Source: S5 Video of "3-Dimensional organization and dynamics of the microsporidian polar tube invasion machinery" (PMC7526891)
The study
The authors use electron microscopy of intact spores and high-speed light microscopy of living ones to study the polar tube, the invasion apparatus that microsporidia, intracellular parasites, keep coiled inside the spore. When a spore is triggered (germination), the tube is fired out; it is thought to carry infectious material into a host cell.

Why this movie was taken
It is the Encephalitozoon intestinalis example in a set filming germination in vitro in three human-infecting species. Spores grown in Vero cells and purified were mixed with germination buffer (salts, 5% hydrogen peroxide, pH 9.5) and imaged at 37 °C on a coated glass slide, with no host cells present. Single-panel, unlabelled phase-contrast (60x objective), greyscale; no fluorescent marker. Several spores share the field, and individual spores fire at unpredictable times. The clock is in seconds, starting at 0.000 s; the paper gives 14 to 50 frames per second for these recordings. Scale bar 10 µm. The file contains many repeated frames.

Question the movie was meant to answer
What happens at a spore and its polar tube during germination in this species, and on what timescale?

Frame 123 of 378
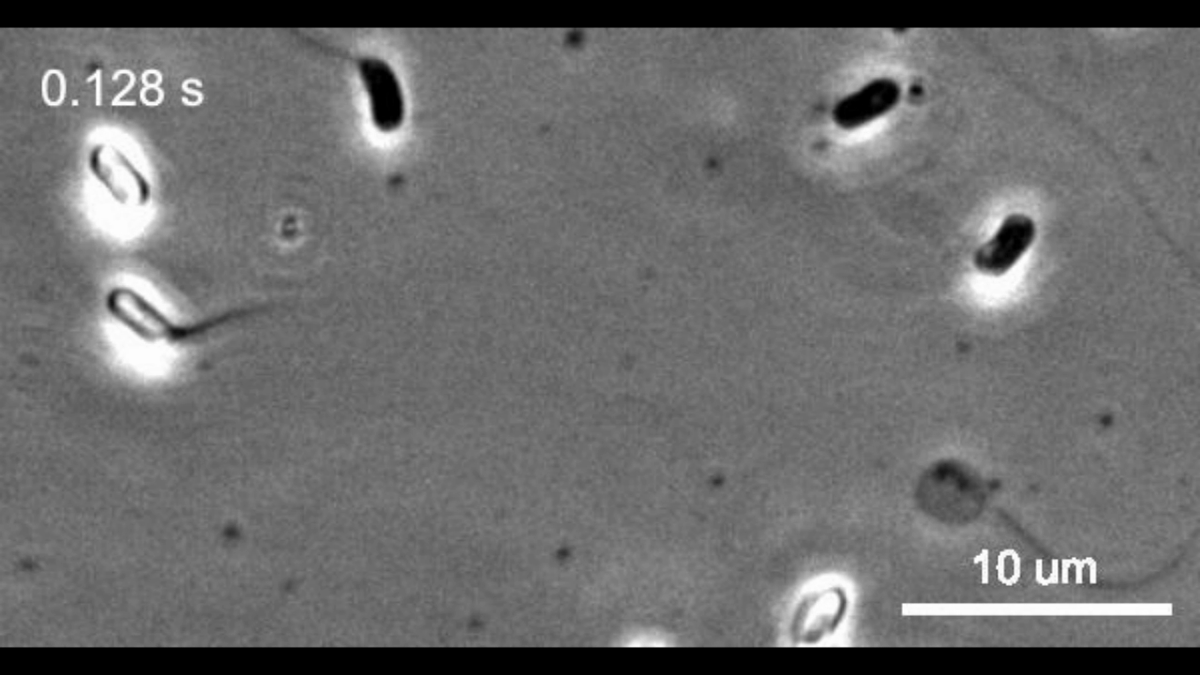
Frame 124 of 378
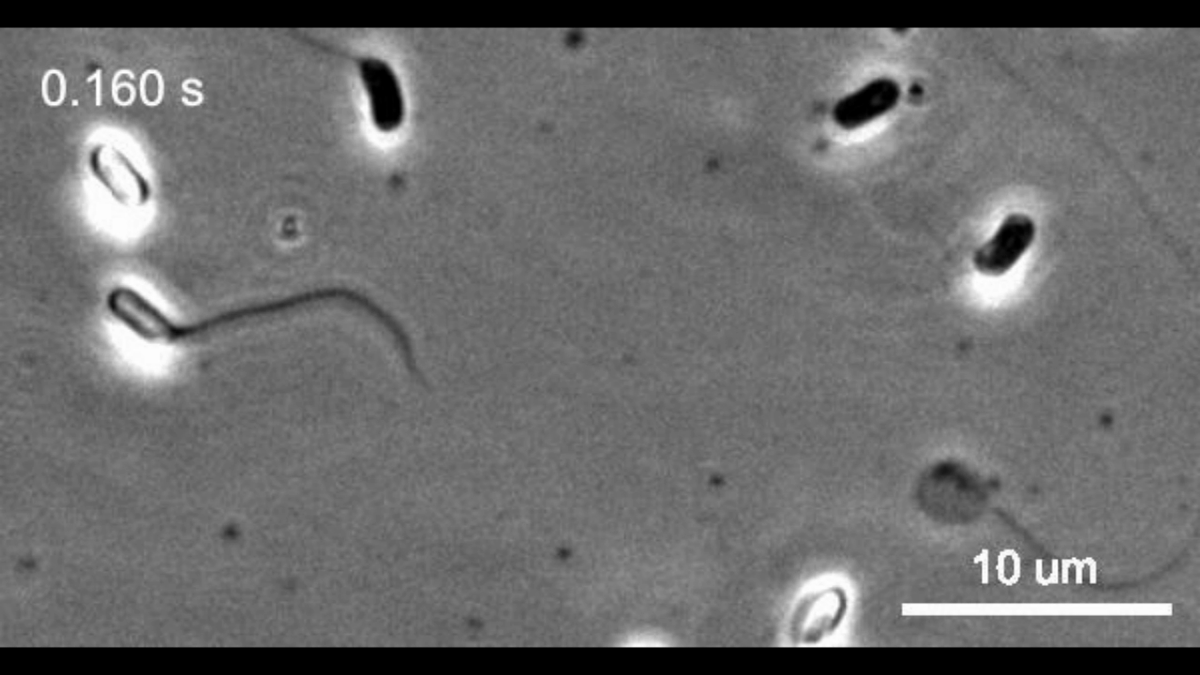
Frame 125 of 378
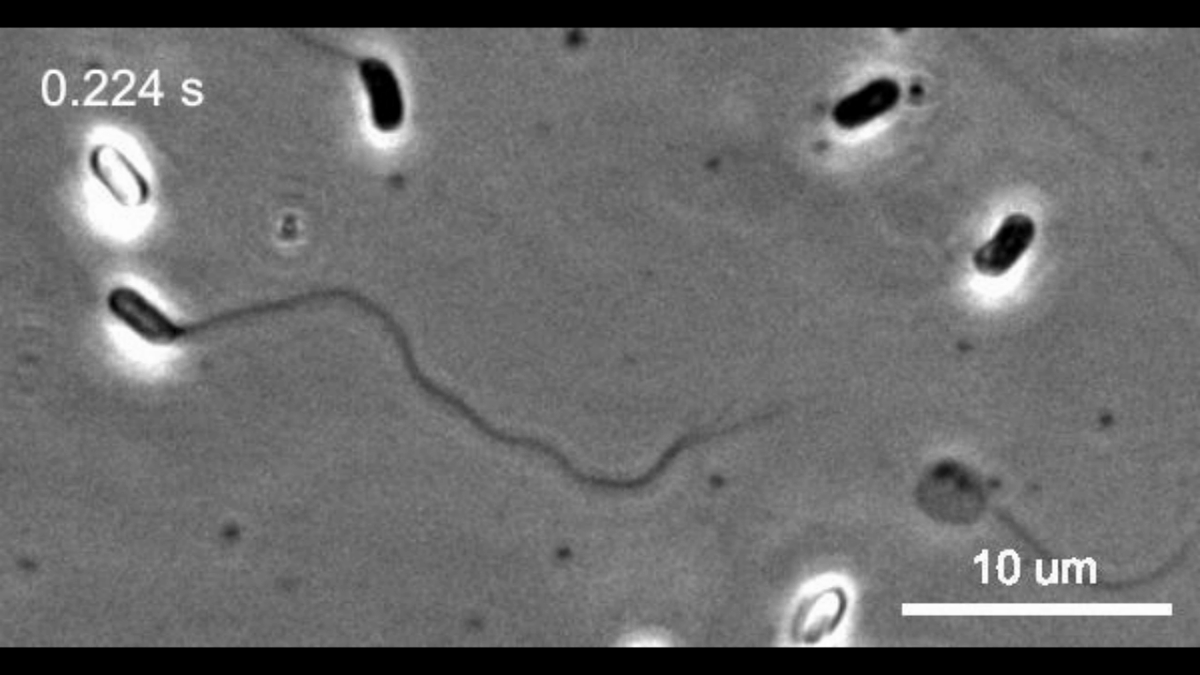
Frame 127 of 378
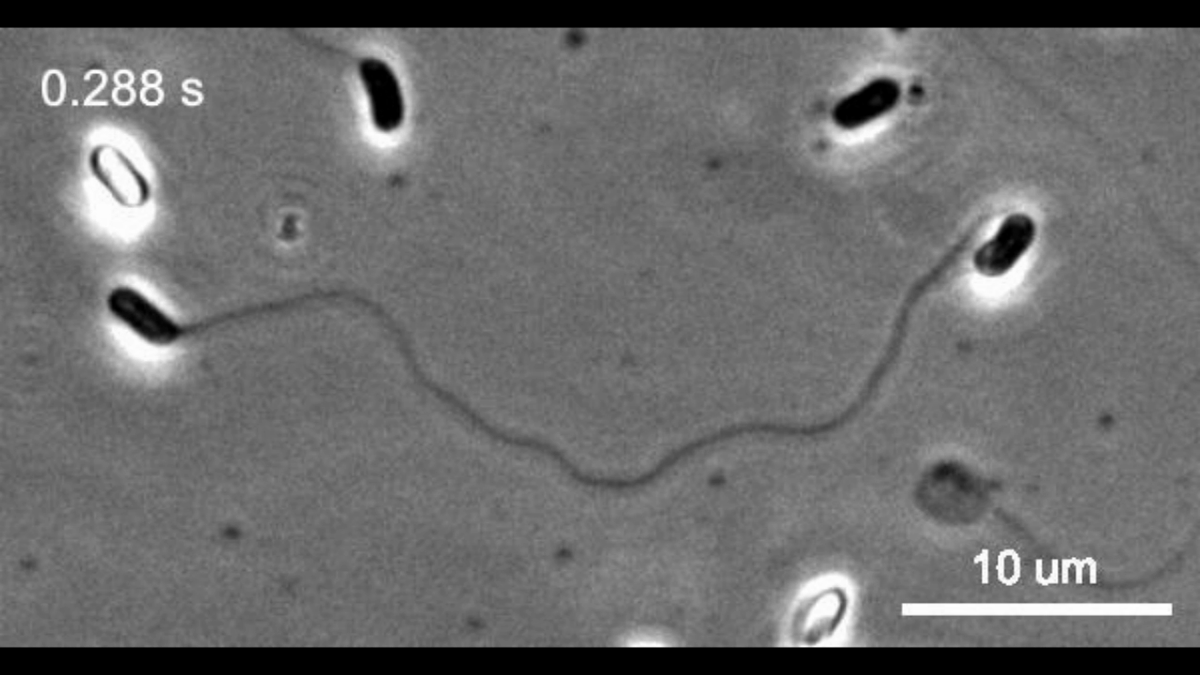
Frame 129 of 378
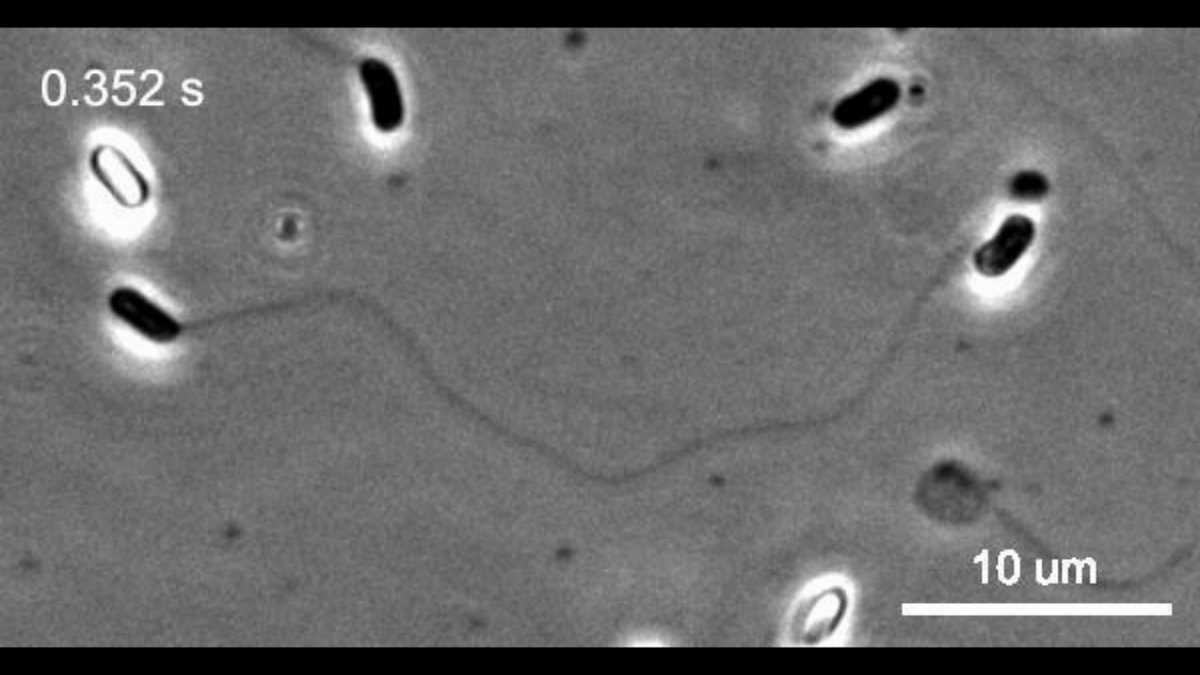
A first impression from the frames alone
Tube extension does not slow as the tube lengthens, then stops within about one image. Seen: the notes' lengths are about 4, 11, 26, about 34-35 and 37 µm at 0.128, 0.160, 0.224, 0.256 and 0.288 s. Each step is therefore roughly 200-260 µm/s until a sudden drop. Known: if a fixed or falling spore pressure were limited mainly by viscous drag along the tube, speed should fall as length grows. Inference: the limiting step may be local, such as eversion at the tip or uncoiling and feeding at the spore, or the drive may be sustained by continuing water entry. The abrupt end then looks more like a store running out than pressure dying away. Caveats are one event, a blurred tip and an end hidden by another spore's halo.

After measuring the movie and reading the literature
Parasite tube fires steadily, then stops quickly
In the one filmed firing of this microsporidian parasite the harpoon-like tube shot out at roughly 215-280 µm per second without slowing and stopped at about 38 µm within about one camera frame, and in the source paper's own plots 12 of 20 spores fit this pattern best.

A microsporidian spore fires a coiled tube in a fraction of a second. If a fixed pressure had to push against drag that grows with tube length, the tip should slow as it goes. The first reader noticed that in this E. intestinalis firing it does not: it runs steadily, then halts.

For this one event the pixels agree. Traced lengths were 3.5, 10.4, 26.3, 35.2, 38.0 and 38.2 µm from 0.128 to 0.320 s, about 215, 249 and 278 µm/s, then about 90-120 and almost nothing. Constant speed with a hard stop fits to 0.39 µm; the simplest drag-limited curve misses by 1.6 µm. The blurred tip at 0.224 s could be read 3 µm shorter, making the steps uneven but not falling. The jump from 0.160 s is a dropped frame, missing from the replay too; Fig 4a appears to show the same event with it. How sudden the stop is remains open, since the tip is then in another spore's halo.

The pattern is already in the paper. S7 Fig plots length against time for 20 spores. On my by-eye digitisation constant speed fits best in 12 of 20, drag in 7 and an exponential in 1; 9 of 19 spores are slower in the second half, with means of 266 and 250 µm/s (p=0.71). So it is a tendency, not a law. The passages read do not discuss the shape.

Other movies help little. The incomplete E. intestinalis firing stopped sharply at 38.4 µm without releasing cargo, which favours a fixed store of tube as the end point, but its first steps are poorly resolved. A. algerae speeds up with length and E. hellem often slows.

The cause is untested in this species. In A. algerae, raising outside viscosity left peak speed and final length unchanged, taken as support for eversion, where only the tip feels outside drag (PMC10942582). But that paper's internal dissipation still grows with length, so steady speed does not show that the limiting step is local. Rising drive or falling internal resistance could balance it.

Verdict: the observation is real for this event and plotted in the source; the interpretation is plausible and partly supported, and its drag argument is already in print for another species. What is left is a weak comparison of published curves, which would need filming near 1,000 frames per second.

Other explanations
Speed:
1. Rising drive or falling internal resistance happens to balance growing drag: about 30%. For: A. algerae speeds up with length (S5 Fig, S3 movie). Not excluded at 32 ms sampling.
2. Drag proportional to length limits the speed: about 15% as the general rule. Against: 1.60 versus 0.39 µm RMS here. For: best fit in 7 of 20 S7 spores; E. hellem often slows (S6 #17, #18, #20).
3. Blur, dropped frames and coarse sampling make it look constant: about 5% for the shape of this event, since Fig 4a restores the missing frame; a real limit on every single step.
Remainder about 5% for causes not considered.

Stop:
4. Pressure lost at the end, not the tube store used up: about 15%. Against: incomplete events halt at a similar length without cargo emerging. Not separable here.
5. Contact with the neighbouring spore: about 5%. Against: S7 spores plateau at about 31-41 µm generally. The S9 tube also ends beside another spore, so S9 does not exclude it.
Remainder about 5%.

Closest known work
PMC7526891 (source, opened in part): already plots the pattern for 20 spores; no constant-speed versus drag comparison in the passages read.
PMC10942582 (eLife 2024, opened in part): nearest test of the interpretation. Same: drag along the whole tube versus at the tip only, and the raised-viscosity test the first reader proposed; peak speed and final length unchanged, taken as support for eversion. Differs: done on A. algerae, curves fitted as sigmoids, no constant-speed-then-stop statement for E. intestinalis in the passages read.
PMC10931468 (PLoS Biol 2024, opened in part): V. necatrix, 53 events, length-time plots, mean maximum 281 µm/s, same three phases; shape of the rise not discussed in the passages read.
PMC10381864 (review, opened in part): three phases and rival firing models.
Frixione et al. 1992, on discharge dynamics: cited by these, not opened, and may already describe the kinetics.
Left as new: only the model comparison on the published curves, 12 of 20 versus 7 of 20, which is weak.

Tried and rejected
The 0.192 s image in the replay: absent. First traced path had a false spur at the spore; restarted at the exit pole. Blur length as an independent speed: rejected, exposure unknown and the halo interferes at 0.256 s. Skeleton lengths for S4: rejected, spore-edge spurs counted. S3 stop: not used as evidence, path end was set by hand. S7 early versus late speed: 266 versus 250 µm/s, 9 of 19 slower late, p=0.71; with one to a few intervals per half, a moderate slowing could be missed.

